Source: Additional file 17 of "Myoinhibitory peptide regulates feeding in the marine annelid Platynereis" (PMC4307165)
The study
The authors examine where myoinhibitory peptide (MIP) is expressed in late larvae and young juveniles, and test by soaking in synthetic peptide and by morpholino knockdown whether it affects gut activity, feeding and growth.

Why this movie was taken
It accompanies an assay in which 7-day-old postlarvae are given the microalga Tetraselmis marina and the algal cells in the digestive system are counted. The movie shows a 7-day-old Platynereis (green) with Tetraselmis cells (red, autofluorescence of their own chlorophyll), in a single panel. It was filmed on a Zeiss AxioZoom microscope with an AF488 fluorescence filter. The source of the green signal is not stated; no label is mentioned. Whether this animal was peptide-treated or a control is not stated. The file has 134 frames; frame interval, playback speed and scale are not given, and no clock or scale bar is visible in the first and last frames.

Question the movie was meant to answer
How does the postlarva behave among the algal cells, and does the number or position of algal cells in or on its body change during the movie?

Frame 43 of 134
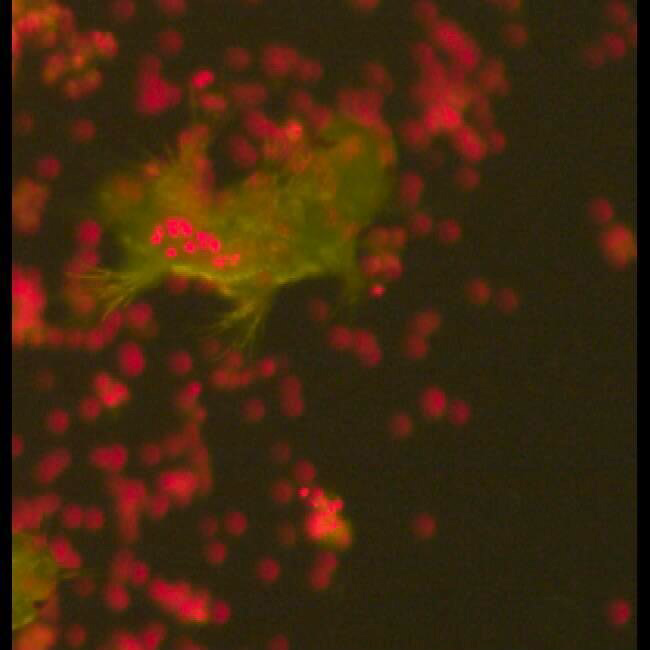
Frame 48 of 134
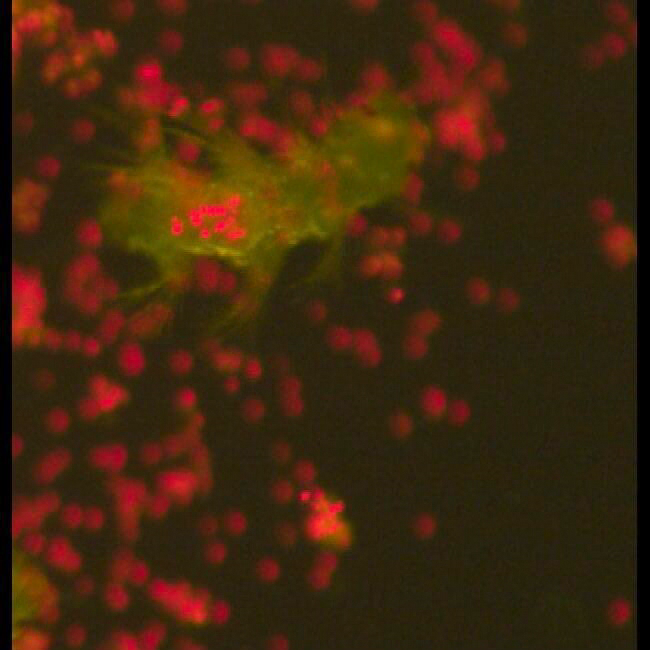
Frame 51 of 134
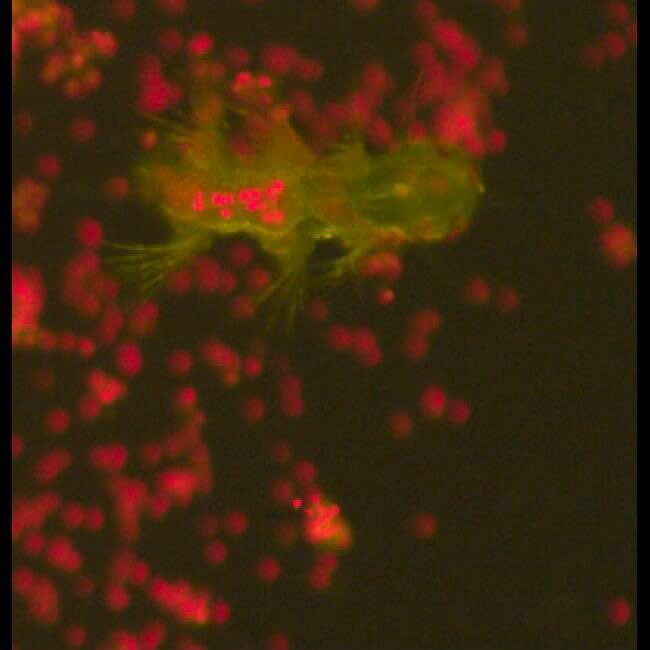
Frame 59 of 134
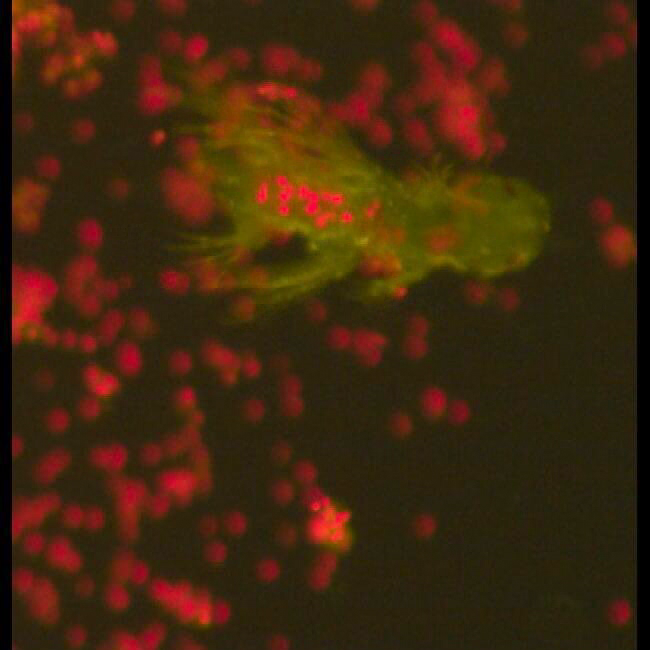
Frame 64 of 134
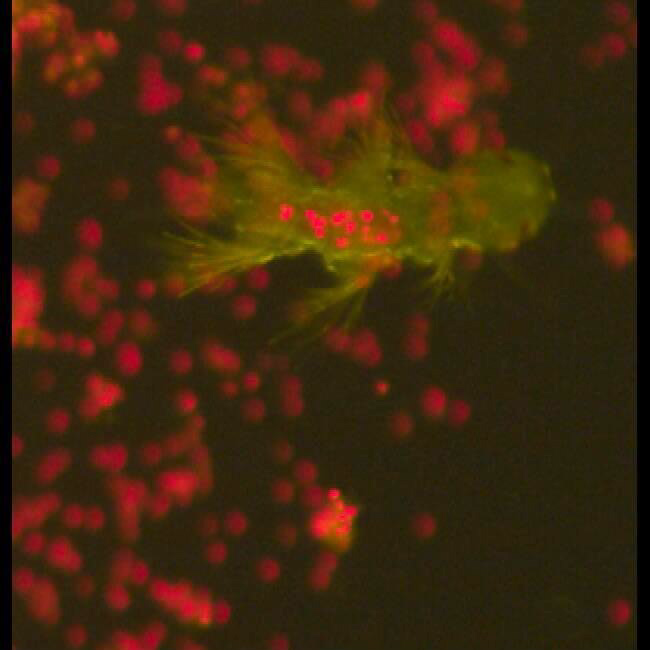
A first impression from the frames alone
The midgut repeatedly divides its contents into front and rear groups, possibly at a preferred site. In the frames, algae form two groups at 35, at 88, and from 105 to about 124, with a lone cell between them for part of the last period. Cells also move headward between groups, so transport goes both ways. The 103-107 split occurs with little change in overall length of the group. Inference: a recurrent local constriction or a folded midgut wall may act as a temporary partition, giving back-and-forth mixing instead of one-way peristalsis. Whether the gap falls at the same body level each time has not been measured.

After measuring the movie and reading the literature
Worm's gut algae sometimes part into two groups
In one young marine worm the swallowed algae visibly parted into front and rear groups in three episodes, but gaps that size are mostly within what a stretched gut with randomly placed cells would give, no fixed dividing site was shown, and the cause, possibly the gut squeezing the authors already report, was not visible.

A seven-day-old Platynereis carries roughly a dozen algae in its midgut. The first reader saw them part repeatedly into front and rear groups and proposed a temporary partition, possibly at one level.

The adverse result comes first. Against a null matched for group length, with twelve discs placed at random, only 5 of 32 frames in the three named splits have a gap above the 95th percentile (1 of 5, 2 of 5, 2 of 22), compared with 62 of 134 in the whole movie. Uneven gaps also occur outside the named episodes. Gap size alone therefore does not show an active partition.

The parting is nonetheless visible at about 32-36, 86-90 and 105-126. In the last, all 22 frames are divided nearly evenly (41-50% of red pixels in the smaller group), against 24% of random layouts; but the frames are not independent, so this is one persistent event in one animal. Cells appear to go tailward in one episode (88-92) and headward in two (102-107, 126-129), judged by eye.

No fixed site was shown. On hand-marked parapodial bases, the gap ranged from 0.44 to 0.99 of the segment (SD 0.15, error about 0.15), followed the centre of the cell group (r=0.57), drifted forward in the first split, stayed still in the second, and went forward and back in the third. The spread is narrower than a free central gap would give (0.22), so a loose preference remains possible.

In the authors' peristalsis movie, a contraction pinches the midgut of another animal into two chambers in two stretches, and Fig 4A marks it between the rear and middle parapodia. This makes wall contraction plausible, and I give it about 50%, with stretching and chance gaps at 35%. The test that would separate them, wall and algae imaged together, cannot be run here.

Direction is also mixed. In that one animal, 6 of 9 hand-picked bouts move headward, 2 tailward, and 1 is not significant; only one clearly sweeps most of the midgut. One of three splits in the feeding movie fits a headward gap.

The paper already reports peristalsis, shows the contraction and suggests mixing, and calls the midgut unregionalized; Figs 3 and 4 do not plot position of gut contents. What remains new is a modest description from a single animal: food parts and moves both ways, with cause untested.

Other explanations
1. Trunk stretching with chance gaps among loose cells: about 35%. For: length-matched null; group length rises to 112-152 px in A and 118-144 px in C. Against: B in a short body; even 41-50% split in 22 of 22 frames of C; weak link to body length (r=0.24).
2. Fixed partition or fold at a preferred site: about 7%. For: gap SD 0.15 is below 0.22 expected for a free central gap; B stationary. Against: range 0.44-0.99, drift in A and C, follows group centre (r=0.57); the group also packs into one at 92-99; paper says the midgut shows no regionalization. Whether the packed group spans that level was not measured.
3. Cells bound in clumps or mucus: about 6%. For: the front group in C moves as a clump. Against: membership changes (lone cell at 110-118, regrouping at 126-129; by eye).
4. Focus or viewing angle: about 2% for the whole effect; it does dim front cells at 86-89 and 105-120 and makes the measure fail at 87-88.

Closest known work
Nearest opened: PMC4307165 (source), same species and nearly the same age; Fig 4A and Additional file 15 show a contraction dividing the midgut, and mixing is suggested. What is left as new is only the description of algae parting and moving both ways in one animal. PMC8821699 (zebrafish larval gut calcium imaging, opened in passages): waves start at the oral side of a bolus and run down and up; differs as a vertebrate, with muscle signal and not shuttled algae. PMC12503930 (Platynereis larvae and algal food, opened, gut passages only): presence of algae in gut; no peristalsis in those passages. PMC2933646 (Drosophila larval midgut) and PMC8874353 (chick embryo gut waves): not opened, search openings only. Searches matched no annelid study tracking gut contents, within openly licensed titles and abstracts.

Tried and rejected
One-dimensional peak gap: peaks merge in clumps. Valley depth along principal axis: axis flips when the group is round and the null printed no result. First null at fixed lengths only: replaced by the length-matched null, which weakened the finding. Automatic body landmarks: not achieved, hand-marked instead. Single-cell tracking: not done. Timing comparison between movies: not possible without the frame interval.

